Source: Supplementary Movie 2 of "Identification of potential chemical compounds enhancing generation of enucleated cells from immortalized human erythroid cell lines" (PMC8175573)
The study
The authors work with HiDEP-1 (HiDEP), an immortalised human erythroid cell line made from iPS cells by expressing HPV-E6/E7. Such lines rarely lose their nuclei as maturing red blood cells do. The authors screen chemical compounds for effects on enucleation and follow selected ones further.

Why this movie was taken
It is part of the live-cell follow-up of the screen, in which individual cells were watched over time after a compound was added. The HiDEP cells here were treated with Fluoro-SAHA, a histone deacetylase inhibitor; the dose for this movie is not stated. Yellow is Kusabira Orange, a fluorescent protein coupled to HPV-E6/E7 expression and carried by viable HiDEP cells. Red is NucRed Live 647, a nuclear (DNA) stain. It is a single panel, with colours overlaid on a grey transmitted-light-type image. Imaging was on a Celldiscoverer 7 at ×20. The movie description says one image every 6 min, but the methods say every 16 min for 48 h, so the interval is uncertain. No clock is printed. Scale bar 10 µm.

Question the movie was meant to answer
How do the shape of the cell, its cell body and its nuclear stain behave over time after the compound is added?

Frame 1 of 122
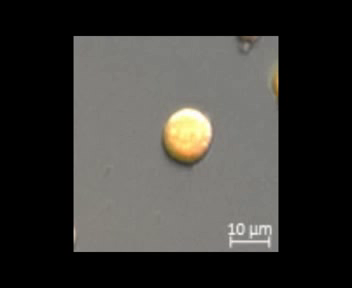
The cell at the centre is a HiDEP-1 erythroblast, an immortalised red-cell precursor kept cycling by HPV-E6/E7, which in other systems disable p53 and Rb. A normal erythroblast leaves the cell cycle, fills with haemoglobin, condenses its chromatin, moves the nucleus to one side and pinches it off by an actomyosin-driven process, leaving a reticulocyte and a membrane-wrapped nucleus, the pyrenocyte. HiDEP cells seldom finish this. Fluoro-SAHA blocks histone deacetylases. Chromatin condensation normally needs these enzymes, and blocking them stops enucleation in primary mouse erythroblasts, yet it enhances enucleation in HiDEP cells (PMC11529606). The drug could therefore push this cell to part with its nucleus, or kill it, and the film tests which follows.

For now the cell is intact and apparently viable: it is round, about 12–14 µm across, with a smooth edge and no blebs or constriction. Kusabira Orange fills it strongly, as expected if its membrane still holds the protein; in the published HiDEP vector it runs from a constitutive promoter (PMC3606290), so it does not by itself show that E6/E7 is being made. NucRed is not resolved as a separate nucleus. A redder tint on one side probably marks DNA beneath the bright Kusabira Orange, but the overlay is saturated over most of the cell, so nuclear position is uncertain. Nothing suggests that a nucleus is leaving. A neighbour at the field's edge has little Kusabira Orange and carries a small vesicle-like protrusion, so it may already be unhealthy.

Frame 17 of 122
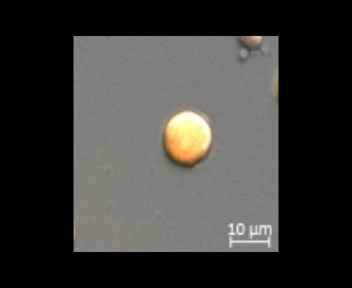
The HiDEP cell stays intact over this interval, which spans only three new exposures, about 18 or 48 min depending on the true interval. It keeps its diameter and strong Kusabira Orange, so its membrane is probably still sealed. Its surface is not static: one side flattens briefly and rounds up again, as a living actomyosin cortex can do, and a faint, Kusabira Orange-poor rim appears beside that side, perhaps a small bleb.

The redder area is now more distinct and has shifted along the cell's edge. Fixed relief shading would not move, so this favours real NucRed signal, probably an off-centre nucleus that turns with the cell or shifts inside it. Slow dye uptake could also strengthen it. An off-centre nucleus is common in erythroblasts, and with no constriction here it does not show enucleation.

The Kusabira Orange-poor neighbour now carries several clear vesicles instead of one, which strengthens the suspicion that it is dying, though the drug need not be the cause.

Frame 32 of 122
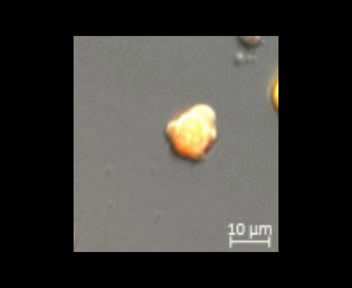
The HiDEP cell has begun to bleb, the first clear sign that it is breaking up. It stays round with only slight shape changes for two exposures while its NucRed tint strengthens briefly along one edge. In the third it has pushed out one large bulge, roughly 5 µm across, and smaller ones elsewhere, while its main body narrows. Probably the actomyosin cortex is contracting hard and the membrane bulges where it detaches or the cortex is weak. In apoptosis elsewhere, caspase-cleaved ROCK1 drives this (PMC8087448), but vigorous actomyosin-driven shape changes also accompany enucleation (PMC11529606), so blebbing alone does not tell the two apart, and no caspase is reported here.

The blebs contain Kusabira Orange and the body stays bright, so the membrane has probably not ruptured outright. There are several protrusions rather than one furrow, and the largest shows no concentrated NucRed signal, so the DNA appears to remain in the main body.

The dim neighbour's vesicles now lie detached, while another Kusabira Orange-bright cell, partly in view at the field's edge since the start, keeps a smooth visible edge, so the cells are not responding in step.

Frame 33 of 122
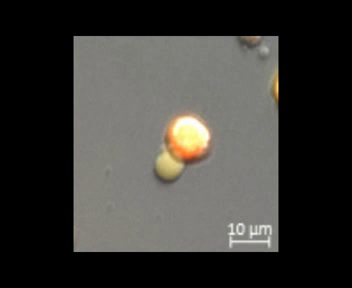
The HiDEP cell has split into two unequal spheres within one interval (6 or 16 min): a rounded main body about 11 µm across that holds the NucRed signal, and one smooth, roughly 7 µm sphere without it, pressed against the body. The sphere lies opposite the earlier largest bleb, so either that bleb retracted and another swelled, or the cell rolled over. Blebs elsewhere retract within one or two minutes (PMC4632591), so neither can be excluded.

The sphere holds Kusabira Orange more dimly, so it is probably membrane-bound cytoplasm, dimmer because it is thinner or diluted. The NucRed signal stays with the main body and its margin looks stronger all round, perhaps condensing DNA, easier dye entry or a change of focus.

A DNA-free sphere parting from a nucleated body is what enucleation would give. The companion film of this drug, described as standard enucleation, passes through one furrow to the same pair of spheres. This film's own description calls it rupture-style enucleation, and the preceding many-sided blebbing is what differs. The sphere is therefore probably a reticulocyte-like piece, although an apoptotic bleb could look the same without a caspase marker. Whether a cytoplasmic bridge still joins the two is unresolved. Retained Kusabira Orange argues against outright lysis.

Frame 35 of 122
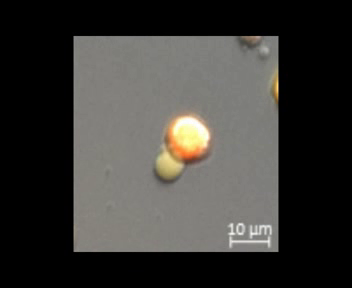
The HiDEP cell shows no new state here, because these frames repeat a single exposure; the stillness says nothing about whether its cortex is working or whether the small sphere is a stable structure.

What this exposure does show is how the split has shared out the contents. Both parts hold Kusabira Orange, so neither membrane has obviously ruptured. The sphere is much dimmer than the body. Soluble protein should equilibrate quickly through an open neck, so this hints at a narrow or closed one, although the sphere's thinner depth could also explain it. The NucRed signal is confined to the body: even the shaded side of the sphere lacks the strong tint seen on the body's shaded side, so relief shading cannot account for it. DNA therefore lies in the body and cytoplasm alone in the sphere.

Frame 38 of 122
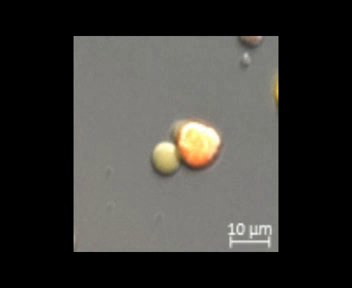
The HiDEP cell's main body is reshaping, so its cortex probably still has working actomyosin. Within one new exposure (6 or 16 min) the round body becomes angular, with a shoulder on its far side and a faint, Kusabira Orange-poor bulge near the sphere, probably a new bleb. Passive collapse could also distort it, but the body has not clearly shrunk.

The sphere behaves differently. It stays smooth and has swung from partly beneath the body to beside it, exposing a slightly oval outline about 7 by 9 µm. Its contact now looks narrower, as expected if only a thin neck or adhesion holds it, though rolling could expose the same junction. It remains evenly dim in Kusabira Orange without visible NucRed, which fits a DNA-free cytoplasmic piece.

The NucRed signal stays with the body as the sphere swings round it, but saturation of the overlay on the lit side means it cannot fix where the nucleus sits. A nucleated body that goes on blebbing is compatible with the untidy, rupture-style enucleation described for this film and also with apoptosis.

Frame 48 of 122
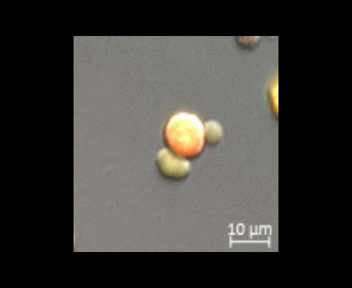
The HiDEP cell now carries two cytoplasmic protrusions rather than one, after two new exposures (12 or 32 min). The main body loses its angular shape and rounds to a smooth oval, so the distortion was reversible and fits cortical contraction and relaxation better than collapse. A sphere about 5 µm across appears on the side opposite the first; it may be the earlier faint bulge, enlarged and carried round, or a new bleb.

The first sphere becomes wedge-shaped, then bean-shaped with two lobes. Its membrane is pliable and may still have a contractile cortex, although pressing against a rolling body could also mould it. In the companion film of standard enucleation, the DNA-free sphere also becomes two-lobed soon after it forms. The protrusions shift in opposite senses around the body, so simple in-plane rotation cannot explain their movement.

Both hold dim Kusabira Orange without visible NucRed, while the body stays bright and NucRed-positive. Cytoplasm is leaving the nucleated body in more than one piece, which sets this cell apart from a single-furrow enucleation and fits a rupture-style split; apoptotic fragmentation is not excluded. Detachment remains unproven.

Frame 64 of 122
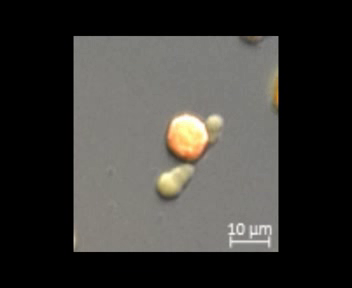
The HiDEP cell's two cytoplasmic lobes keep reshaping over three new exposures (18 or 48 min) while its main body stays rounded, slightly angular and bright in Kusabira Orange. The larger lobe deepens its cleft, gathers into one sphere beside the body, then becomes a pear whose narrow end points back toward it. The smaller splits into two bulges, then shows a bead with a short tail. Such reversible changes suggest contractile cortex within the lobes, although tugging on a thin tether or a rolling body could also deform them. The larger lobe now meets the body at its tip at most, so it is nearly or fully detached.

Its Kusabira Orange brightens when it rounds and fades in its tail, so thickness explains much of the dimness I had linked to a closed neck. Neither lobe shows NucRed. Young reticulocytes are also irregular and multilobed (PMC6050374), and the DNA-free sphere in the companion film of standard enucleation pinches and re-rounds in the same way. The lobes therefore fit nascent reticulocyte pieces, though the large, Kusabira Orange-rich nucleated body means most of the cell stayed with the nucleus, which is unusual.

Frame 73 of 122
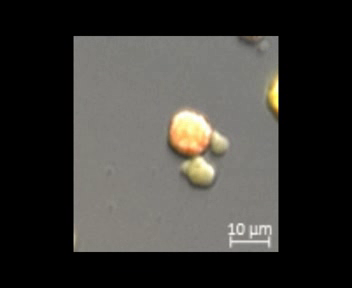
The HiDEP cell's two cytoplasmic lobes are still remodelling over two new exposures (12 or 32 min), and both now look anchored to the main body. The larger lobe swings beneath the body, shortens from a pear to a heart shape with its point toward the body, then gathers into a rounder mass with a small side bead. The smaller lobe separates into two beads, then merges into a teardrop whose tip also faces the body. That shared orientation suggests thin membrane tethers, although sticky contact could do the same. It weakens my view that the larger lobe was nearly or fully detached.

The lobes change differently while the body stays about 11 µm across, so body rolling alone is a poor explanation; residual actomyosin in each lobe is more likely. The body remains bright in Kusabira Orange, arguing against lysis. Its NucRed tint looks patchier, perhaps from chromatin clumping or surface relief, but no NucRed enters either lobe. The nucleus and the DNA-free cytoplasm are therefore apart but perhaps not yet fully severed, as in an incomplete, untidy enucleation; apoptosis remains unproven.

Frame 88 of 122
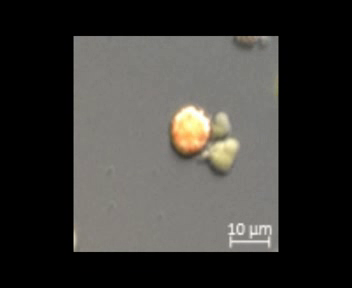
The HiDEP cell's main body is becoming active again at its surface over three new exposures (18 or 48 min). Its smooth outline first turns slightly bumpy and then carries several small knobs on the side near the smaller lobe. These are probably small blebs from renewed cortical contraction, although crenation through water loss could look similar. The body has become somewhat oval without clearly shrinking, and it stays bright in Kusabira Orange, so lysis still looks unlikely.

Both lobes keep remodelling. The larger goes from a notched block to a cluster of bulges, then a three-cornered mass; the smaller extends a pale cap, rounds into a smooth sphere, then elongates. That sphere lacks a tip facing the body, so I leaned too heavily on their shared orientation as evidence for tethers. Still, the larger lobe swings back and forth around the body without drifting away, and a small bead now lies between them, perhaps on a thin strand. In the companion film of standard enucleation, small vesicles likewise collect between the nucleated body and the DNA-free sphere. No NucRed appears in either lobe here, so the DNA stays with the body while the cytoplasmic pieces remain held close by.

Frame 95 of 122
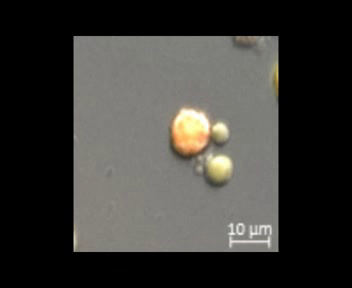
The HiDEP cell's two cytoplasmic lobes have both relaxed into smooth spheres, about 7 and 5 µm across, within one interval (6 or 16 min). Rounding means tension is now even around each surface: their cortices may have stopped contracting locally, or slight swelling may have smoothed them. Both still hold Kusabira Orange, so neither has obviously burst, and the larger looks brighter as it rounds up, as expected if it is now thicker.

The larger sphere has moved outward, leaving a visible gap to the body. The single bead there has become a cluster of about three small, Kusabira Orange-poor vesicles. A membrane tether breaking into beads could produce this, as could small blebs shed by either partner, so separation looks more likely but is not proven.

The main body stays bright and knobbly, keeping the NucRed signal, while neither sphere shows it. DNA-free cytoplasm parting from a nucleated body fits enucleation in outcome, though here it has parted as two small pieces rather than one large reticulocyte.

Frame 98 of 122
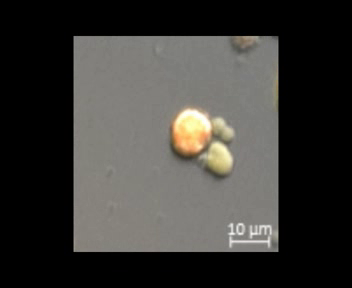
The HiDEP cell's two cytoplasmic lobes have left their smooth spherical state within one interval (6 or 16 min). The smaller lobe pinches into two joined beads, each about 4 µm across, and the larger becomes an egg roughly 6–7 by 9 µm. Local actomyosin contraction in each lobe probably drives this, although their close packing could also mould the larger one. The beads look dimmer in Kusabira Orange, as expected if they are thinner, and neither lobe has obviously collapsed or leaked.

The larger lobe has also swung back against the body, closing most of the gap, and the small vesicles are now bunched between them. I therefore read too much into the gap as separation: a slack tether or sticky contact still fits.

The main body keeps its size and strong Kusabira Orange while most surface knobs flatten, which favours reversible blebbing over crenation. The NucRed signal remains there and none enters the lobes, so the division between nucleated body and DNA-free cytoplasm is unchanged.

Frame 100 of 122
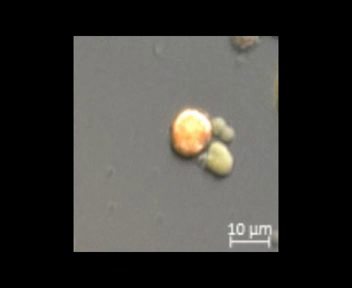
The HiDEP cell and its fragments show no change because these three frames repeat one exposure: the smaller lobe stays pinched into two beads, the larger stays egg-shaped against the main body, and the small vesicles remain bunched between them. Kusabira Orange persists in all the larger parts, so none has obviously lysed, and the NucRed signal stays in the body.

The stillness therefore says nothing about whether the cortex has stopped working. A nucleated body with DNA-free cytoplasmic lobes beside it remains the state of the cell, with no new evidence on whether the lobes are severed or whether death is under way.

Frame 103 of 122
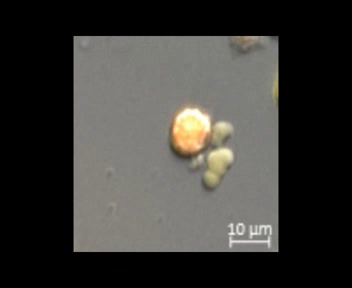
The larger cytoplasmic lobe of the HiDEP cell is now contracting into pieces: within one interval (6 or 16 min) the egg has lengthened to about 11 µm, with a shoulder at one end and a roughly 4 µm bead set off by a sharp furrow at the other. The furrow lies at the free end, away from the body and other lobe, so moulding by close packing, which I had allowed, is now a poor explanation. Local contraction of actomyosin is more likely, probably powered by ATP still in the lobe, although a furrow seen once could also come from a membrane tube beading under tension or two fragments sticking together. All its parts keep Kusabira Orange, so none has obviously burst, and the bead may yet merge back.

The smaller lobe reverses its pinch, its two beads merging into a rounded head with a tapering tail.

The larger lobe again stands clear of the body, while the small vesicles stay beside the body, weakening the idea that they lie on a tether joining the two. The body's edge is scalloped again, consistent with recurring small blebs. NucRed enters neither lobe, so the pinching divides cytoplasm only and moves no DNA.

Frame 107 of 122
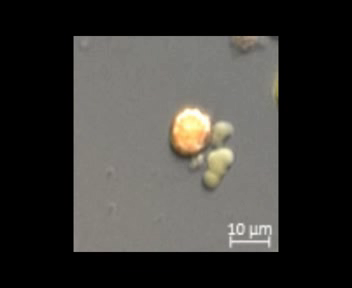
The HiDEP cell and its fragments show no change, because these four frames repeat one exposure. The larger cytoplasmic lobe keeps its furrow and terminal bead, the smaller keeps its rounded head and tapering tail, and the small vesicles stay beside the main body. The furrow has therefore been seen only once, and its persistence does not show that it is stable or that the bead has been sealed off. Kusabira Orange remains in the body and both lobes, so none has obviously lysed, and no NucRed is visible in either lobe. The body holds the DNA and the lobes hold cytoplasm, as before.

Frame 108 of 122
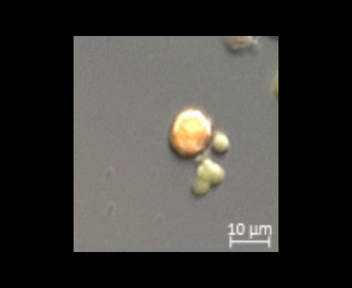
The HiDEP cell's cytoplasmic lobes change again within one interval (6 or 16 min). The smaller lobe draws in its tail and rounds into a compact sphere about 4 µm across, its Kusabira Orange brightening as expected if the same cytoplasm is now thicker. It looks slightly smaller than the earlier 5 µm sphere, so it may have lost some volume, though viewing angle could explain that.

The larger lobe shortens into a cluster: its terminal bead remains but overlaps the rest more broadly, while the other end splits into two bulges and a small knob facing the body. This three-way shape argues against a simple beading tube. Patchy cortical contraction fits better, although the overlap could be continuous cytoplasm or separate fragments stuck together.

The small vesicles again lie between body and larger lobe, reopening the tether idea. The body's scallops have smoothed, consistent with reversible blebbing. It keeps the NucRed signal, and none enters either lobe.

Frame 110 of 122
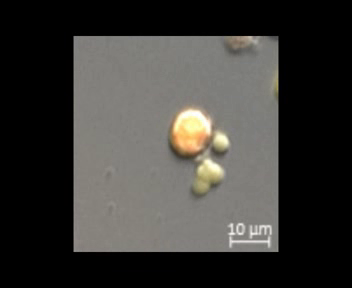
The HiDEP cell and its fragments show no change, because these frames repeat one exposure. The smaller cytoplasmic lobe stays a compact sphere, the larger keeps its clustered bulges and terminal bead, and the small vesicles remain between the larger lobe and the main body, whose outline stays smooth. The stillness tells us nothing about whether the cortex is still contracting, and the cluster has been seen at only one moment. Kusabira Orange persists in the body and both lobes, arguing against lysis, and no NucRed is visible in either lobe, so the separation of DNA from this cytoplasm holds. Whether the body is a pyrenocyte in the making or a dying cell is untested.

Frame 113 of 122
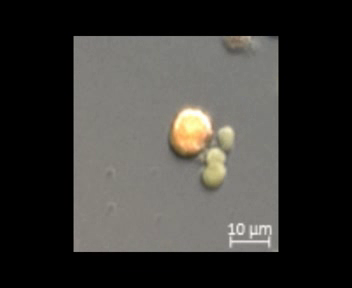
The HiDEP cell's larger cytoplasmic lobe has reorganised within one interval (6 or 16 min) from a three-way cluster into a smooth figure-of-eight, with beads about 5 and 6 µm across. The bigger bead exceeds any bulge in the cluster, so bulges have probably merged through continuous cytoplasm. This weakens the separate-fragments alternative, although restacking could hide a fragment. Relaxation in one part of the cortex and contraction at the waist would explain the shape, but two spheres pressed together would look much the same.

The smaller lobe stretches into a pear about 4 by 6 µm and dims in Kusabira Orange as its cytoplasm spreads. Its regained length makes the volume loss I suggested at frame 108 less likely. Its tapered end now meets the larger lobe rather than the body, and both lobes have shifted together around the small vesicles, so they may also stick to each other.

The body stays bright, with a small new knob facing the lobes, probably a bleb. No NucRed enters either lobe, so the DNA remains with the body.

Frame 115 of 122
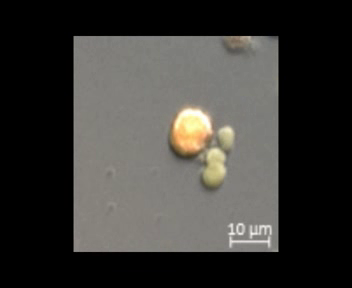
The HiDEP cell and its fragments show no change, because these frames repeat one exposure. The larger cytoplasmic lobe keeps its figure-of-eight, the smaller stays pear-shaped with its tapered end against it, and the small vesicles remain beside the main body, which keeps its single knob. The waist has therefore been seen at only one moment, and nothing here shows whether the cortex is still working. Kusabira Orange persists in the body and both lobes, arguing against lysis, and no NucRed is visible in either lobe. A nucleated body beside DNA-free cytoplasm remains the reading, with apoptosis untested.

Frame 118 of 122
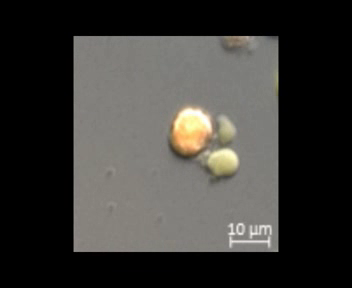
The HiDEP cell's larger cytoplasmic lobe has relaxed its waist within one interval (6 or 16 min), and its two beads have become one smooth, slightly oval mass about 7 by 8 µm. That is larger than either bead and roughly what their pooled volume would give, so continuous cytoplasm probably flowed back together as cortical tension evened out. The two-pressed-spheres alternative now looks unlikely, although a hidden bead cannot be excluded. The lobe's Kusabira Orange brightens, as expected if it is thicker.

The smaller lobe does the opposite, stretching into a dimmer wedge about 7 µm long with a pale cap. The cap may be a thin bleb holding little cytoplasm, or simply out of focus. A slight gap now separates it from the larger lobe, weakening the idea that they stick together.

The main body's knob has flattened, consistent with bleb retraction, and it stays bright. The vesicles again lie between it and the larger lobe. No NucRed enters either lobe, and a DNA-free piece that pinches and re-rounds like this resembles the one in the companion film of standard enucleation.

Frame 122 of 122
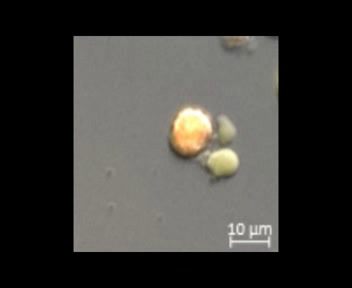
The HiDEP cell and its fragments show no change over these last frames, because they repeat one exposure and do not show that the cortex has come to rest. The larger lobe stays a single smooth oval, the smaller stays a dim wedge with its pale cap, and the vesicles remain between the body and the larger lobe.

The film therefore ends with a rounded, NucRed-positive body and two cytoplasmic lobes, all still holding Kusabira Orange, so none has obviously lysed. No NucRed is visible in either lobe, but a discrete nucleus was never resolved in the body. This outcome, DNA in one part and cytoplasm alone in the others, agrees with the film's description as rupture-style enucleation. It is an untidy version: blebbing came first, the cytoplasm left in two pieces, and the nucleated body kept most of the volume, whereas a reticulocyte normally takes most of the cytoplasm (PMC11529606). Full detachment, apoptosis and Fluoro-SAHA as the cause remain unproven without a caspase marker or an untreated cell.

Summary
A HiDEP-1 erythroblast under Fluoro-SAHA blebs and then comes apart into a NucRed-positive body and DNA-free lobes of cytoplasm, the outcome the film's description calls rupture-style enucleation. Each exposure is held for about five frames, so the film holds only 25 exposures and lasts about 2.4 h (6 min each) or 6.4 h (16 min each); the moment of drug addition is not shown. The cell stays round and bright in Kusabira Orange until blebs erupt at frame 28 (about 0.6 or 1.6 h), probably because its actomyosin cortex contracts and the membrane bulges at weak points. One interval later (frame 33) it is a body with one sphere of cytoplasm; a second lobe stands out by frame 43 (0.9 or 2.4 h). Until the last new exposure (118), both lobes repeatedly pinch, merge, stretch and round up, while the body makes and resorbs small knobs. Body and lobes keep Kusabira Orange, so none has obviously lysed. NucRed stays in the body. Blebbing can come from caspase-cleaved ROCK1 in apoptosis (PMC8087448) or accompany contractile shape change in enucleation (PMC11529606); this film has neither a caspase reporter nor an untreated cell.

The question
The movie answers most of this. Cell shape: smooth and round (frame 1), blebbing (28), split into body and sphere (33, 38), then a body with two remodelling lobes (43 to 122). The cell body narrows from about 12–14 to 11–12 µm and remains bright, so it persists rather than collapsing. Nuclear stain: relative to Kusabira Orange, NucRed on the body's shaded side rises around the split, peaks near frames 43–48 and falls back to about its starting level by the end. It is three to five times stronger there than on the shaded side of the lobes, so shading cannot explain its confinement to the body, but overlay saturation prevents a discrete nucleus from being resolved. The companion film of standard enucleation, under the same drug, ends with the same partition after a single furrow; here many-sided blebbing precedes it and the cytoplasm leaves in two pieces. Enucleation by rupture is the better reading, with apoptotic fragmentation not excluded. HDAC inhibition is reported to enhance enucleation in HiDEP cells (PMC11529606), but one cell cannot establish a drug effect.

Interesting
First, the lobes remodel until the last exposure, most clearly where the larger splits into bulges and re-merges (frames 108 to 118). The DNA-free sphere in the companion film does the same, and young reticulocytes are irregular and multilobed (PMC6050374), so this may be normal behaviour of fresh enucleated cytoplasm with its own contractile cortex. I am confident of the remodelling, less of the cause. Blebbistatin or a ROCK inhibitor with LifeAct imaging would test it.

Second, both lobes stay near the body, often with small Kusabira Orange-poor vesicles between (95, 108, 122); the companion film shows similar vesicles. Vesicles gather where nucleus and reticulocyte part in other erythroblasts (PMC11529606), but those are inside the cell. These could be remnants of a broken neck, or lie on thin tethers; I am unsure which. A membrane dye, with photobleaching of Kusabira Orange in one lobe, would show whether cytoplasm is continuous.

Third, the final body and lobes together hold roughly 85% of the starting volume, with about a quarter of it in the lobes. A reticulocyte normally takes most of the cytoplasm, so this nucleated body keeps too much, and the lobes may make poor red cells. My confidence is low, because volumes come from flat outlines. Three-dimensional imaging with a caspase-3/7 reporter, annexin V, glycophorin A and separate NucRed, with and without the drug, would distinguish aberrant enucleation from apoptosis.

